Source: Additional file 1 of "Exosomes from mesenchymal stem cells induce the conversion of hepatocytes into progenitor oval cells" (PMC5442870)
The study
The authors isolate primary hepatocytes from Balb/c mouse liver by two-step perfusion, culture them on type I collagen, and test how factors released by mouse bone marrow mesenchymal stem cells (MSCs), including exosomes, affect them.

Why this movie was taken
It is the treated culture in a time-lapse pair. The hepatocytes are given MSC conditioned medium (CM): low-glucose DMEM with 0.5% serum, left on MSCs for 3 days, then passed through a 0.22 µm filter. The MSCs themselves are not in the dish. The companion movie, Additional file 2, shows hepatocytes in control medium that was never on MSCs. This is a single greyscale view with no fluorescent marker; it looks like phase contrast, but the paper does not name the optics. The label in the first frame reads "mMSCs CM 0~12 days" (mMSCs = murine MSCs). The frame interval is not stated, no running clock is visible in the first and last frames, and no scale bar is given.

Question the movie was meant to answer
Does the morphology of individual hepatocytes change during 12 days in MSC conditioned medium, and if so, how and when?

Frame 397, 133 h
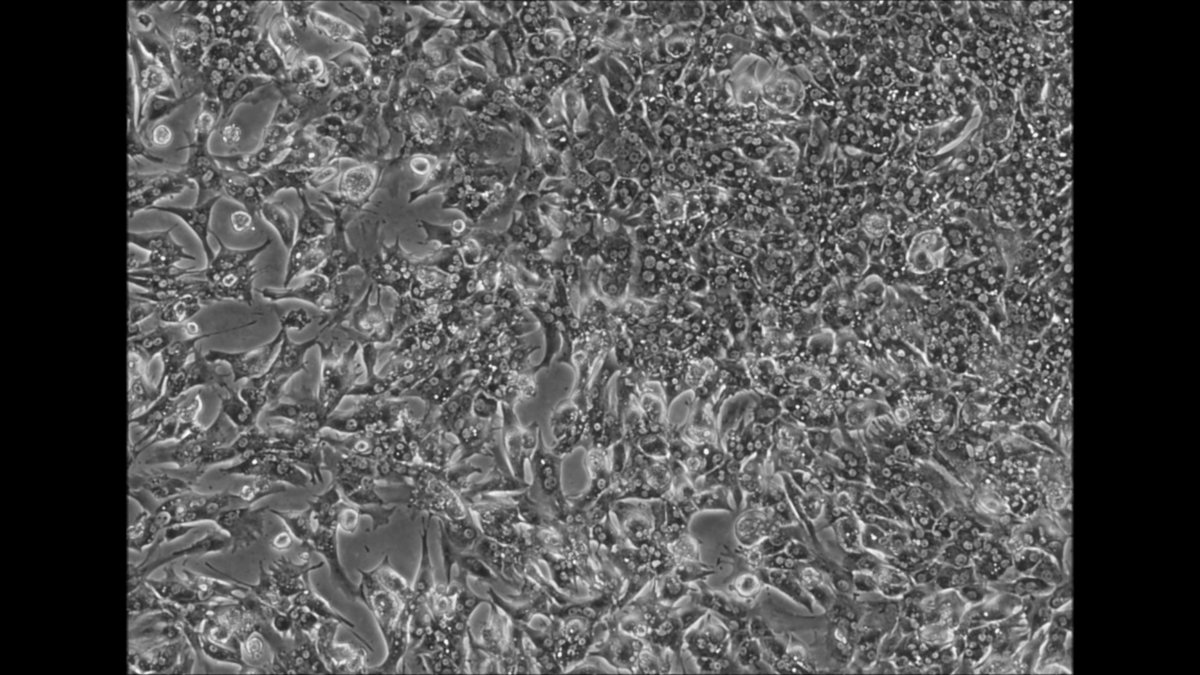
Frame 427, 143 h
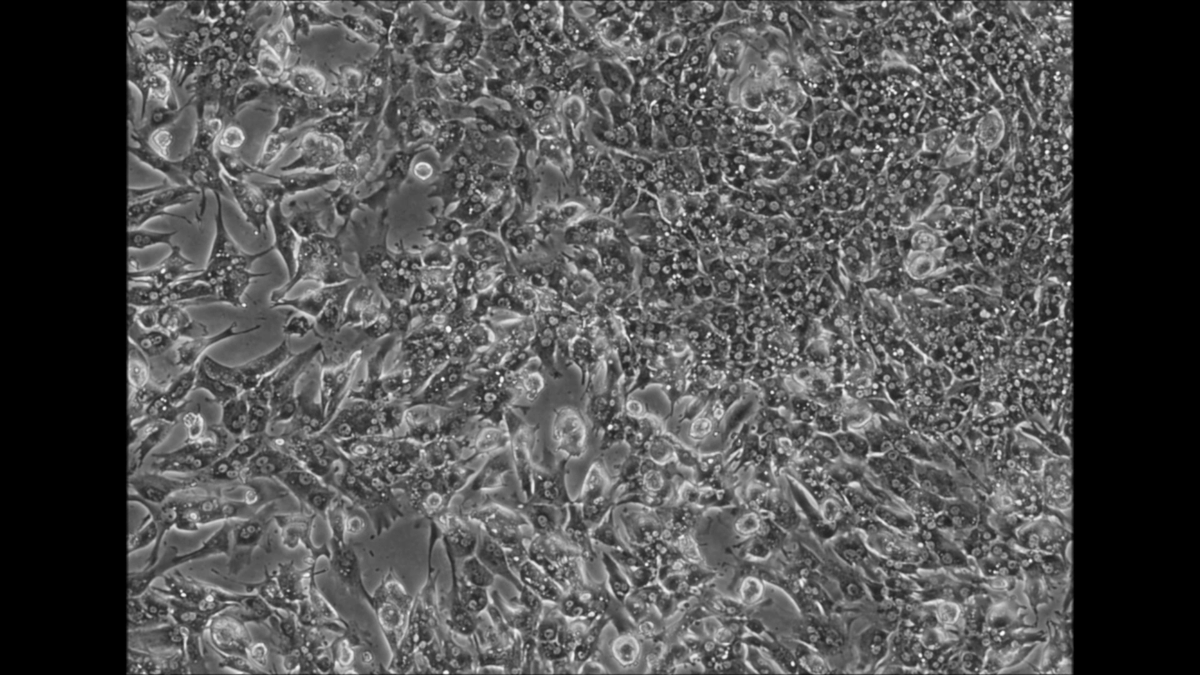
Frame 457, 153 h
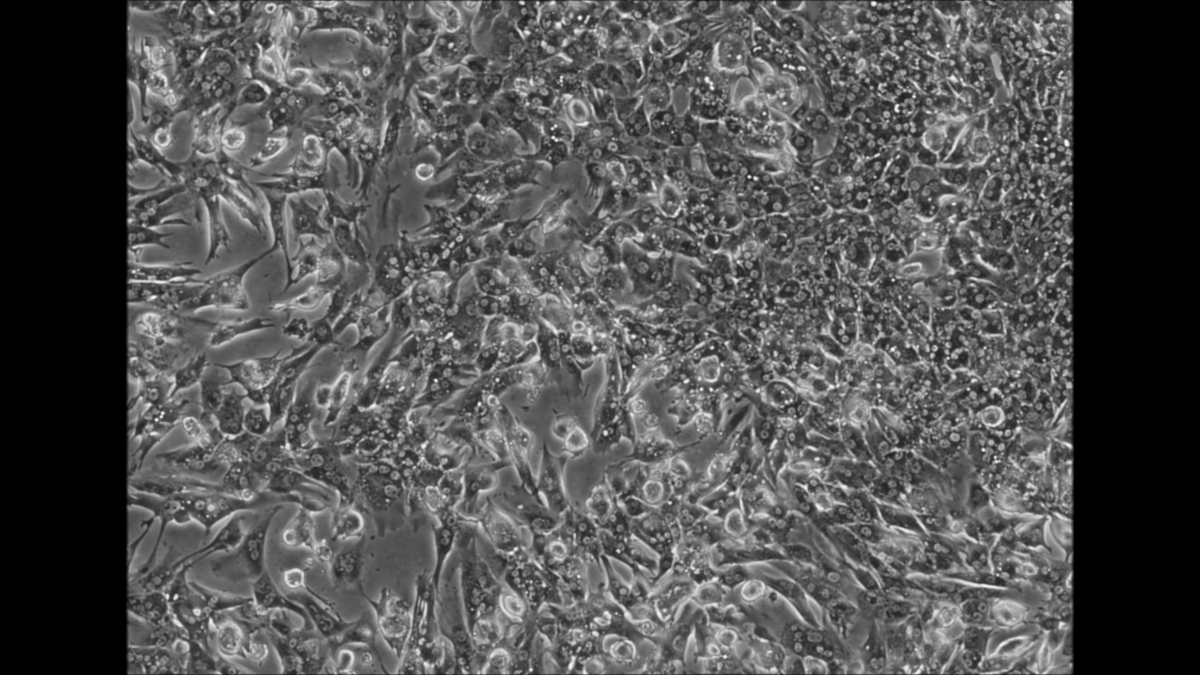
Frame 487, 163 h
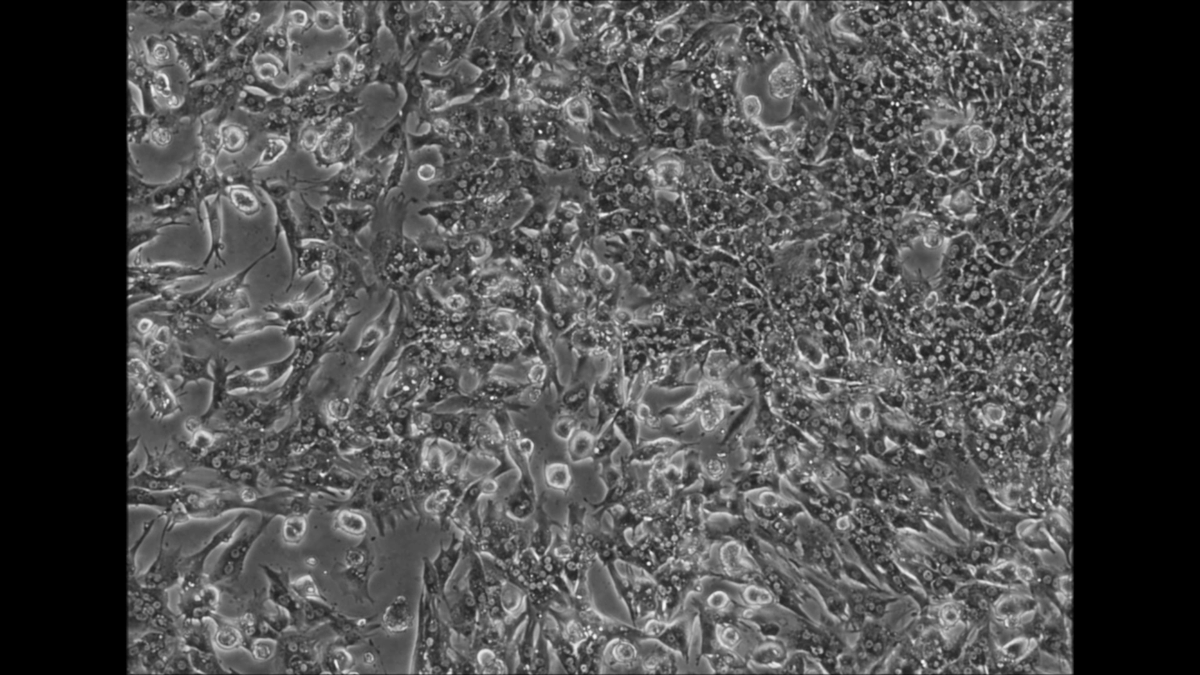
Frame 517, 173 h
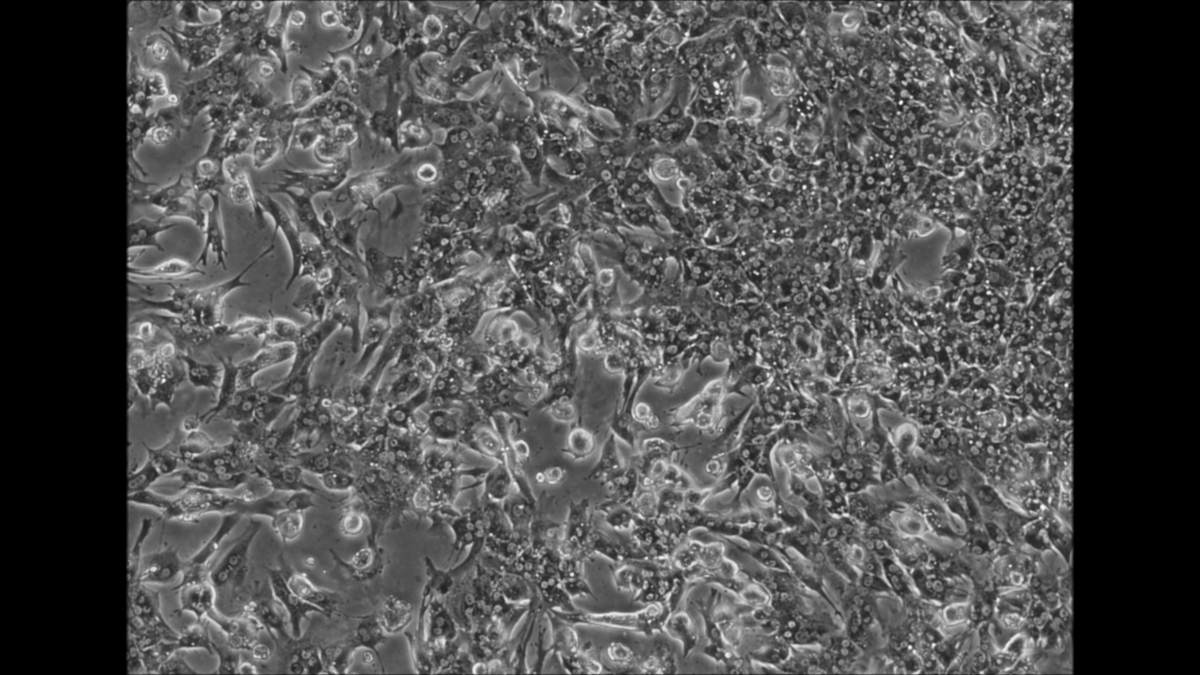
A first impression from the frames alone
Crowded hepatocytes keep epithelial packing for days after sparse neighbours fail in the same medium. Seen: both sides share the same dish and conditioned medium. The notes measured broad open collagen rising to about 13% of the less crowded side by 288 h, while the crowded side stayed below about 2%. Clearings do appear on the crowded side from 153-163 h, but its largest one closes by 230-240 h. Inference: local density, through junctions or short-range secreted factors, sets the outcome more strongly than the medium does. This could mask or mimic an MSC effect, because the control starts sparser. Uneven seeding of healthier cells is an alternative.

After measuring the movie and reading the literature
Crowded liver cells outlast sparse neighbours in one dish
In one filmed field of mouse liver cells, 14 of 24 tiles on the sparser side but only 1 of 24 on the more crowded side ended more than 10% cleared after 12 days in the same medium; this fits the known effect of crowding, but one field cannot separate crowding from other left-right differences.

What cannot be settled comes first. There is one field per medium, the two dishes start at very different densities, and no markers were used. The cause of the pattern and any mechanism are untested.

What is seen is clear. The field starts with a gradient, about 32 bright nuclear-type spots per 10^4 pixels on the left and 44 on the right. In two days the hepatocytes spread and close nearly every gap. Then the left cells stretch (alignment 0.30 against 0.17 on the right at 100 h), retract and clear. At the end 14 of 24 left tiles but 1 of 24 right tiles are more than 10% open. The left third reaches 28%, the middle 9%, the right 1%, and that order holds in 6 of 6 mask settings. The crowded side is only relatively preserved: it loses about a quarter of its spots, and although one clearing closes by about 240 h, another persists.

Crowding is my favoured cause, at about 50%. Starting density predicts final clearing over 48 tiles (rho -0.70), and density averaged over 100 pixels or more predicts best (-0.81). Separate-well experiments already show sparse hepatocytes flattening by day 7 while dense ones stay packed and functional. Yet much speaks against a simple local effect. Removing position leaves -0.24 at the end and -0.02 at 150-200 h. Within columns the correlation is -0.11, with only 5 of 8 columns negative. At equal density, left tiles clear 12.6% (n 8) and right tiles 1.5% (n 9). Healthier cells on the right, or a gradient across the dish, fit these facts too. The control supports the density link at 150-200 h (rho -0.58) but weakly at the end (-0.22).

That density outweighs the medium is not supported: the control begins about 30-42% open against 1-5%, and the few overlapping tiles give no consistent difference. The warning about confounding is fair. Control cells also elongate by 66-100 h, although the paper says they kept a flattened epithelial form. The paper gives no plating density and does not discuss crowding; Fig. 3b shows the mismatch without comment.

This is a new instance of a known density effect, with only the staggered timing inside one sheet left as new. Its main use is as a caution to match plating density.

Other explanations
1. Uneven seeding or attachment of healthier cells, density a bystander: about 25%. For: matched-density tiles differ by side; right side has brighter spots and sharper texture from 0 h. Against: no viability marker, so untested; sharpness may follow cell content.
2. Gradient across the dish (oxygen, medium depth, coating, wall distance): about 15%. For: outcome follows x (rho -0.74) and within-column density hardly matters. Against: field only about 2 mm wide by the Fig. 3 scale bar; control shows a mid-movie density relation.
3. Initial gaps persisting or reopening: under 5%. For: initially open pixels end open more often over the whole field (22.5 vs 12.5%), and initial open area correlates with final (rho 0.64; 0.31 after x and y). Against: gaps closed by 48 h; inside the left third 33.8 vs 28.0%.
4. Focus, illumination or mask artefact: under 3%. Against: brightness balanced, 6 of 6 settings keep the order, clearings seen directly. Focus tilt not fully excluded.
5. Non-parenchymal cells driving the clearing: under 5% as sole cause. Round bright cells sit in clearings; identity untestable without markers.

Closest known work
Nearest: PMC7485858 (opened). Human hepatocytes from chimeric mice at four densities on type I collagen: flattened at low density by day 7, packed with bile canaliculi and better albumin, CYP and HNF4a expression at high density; cites earlier human, rat and HepaRG density work. Same: crowding keeps hepatocyte form in one medium. Differs: separate wells, human cells, end points. Left as new here: only the time order of failure across neighbouring regions of one mouse sheet, in one field.
PMC5041105 (opened): small-volume channels keep cobblestone hepatocytes for three weeks at equal density, standard wells turn mesenchymal and die after 7 days; attributed to endogenous signals. Varies volume, not density.
PMC5517567 (opened): fibroblast-like change at 21% O2, less at 5%; passages found do not test density.
PMC3598962 and PMC11096382 (opened by keyword): no density comparison in the passages found.

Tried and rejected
Leftover gaps (closed by 48 h). Illumination and threshold artefacts. Strictly local density as sufficient cause: rejected (matched tiles differ by side; within-column r -0.11). 'Density beats medium': not testable, almost no density overlap, one field per medium. General closure of clearings on the crowded side: rejected, one followed closes and another persists. Absolute nucleus counts: detector also picks droplets and edges, worse in the control. Late control open area as bare area: mask includes thin cells.

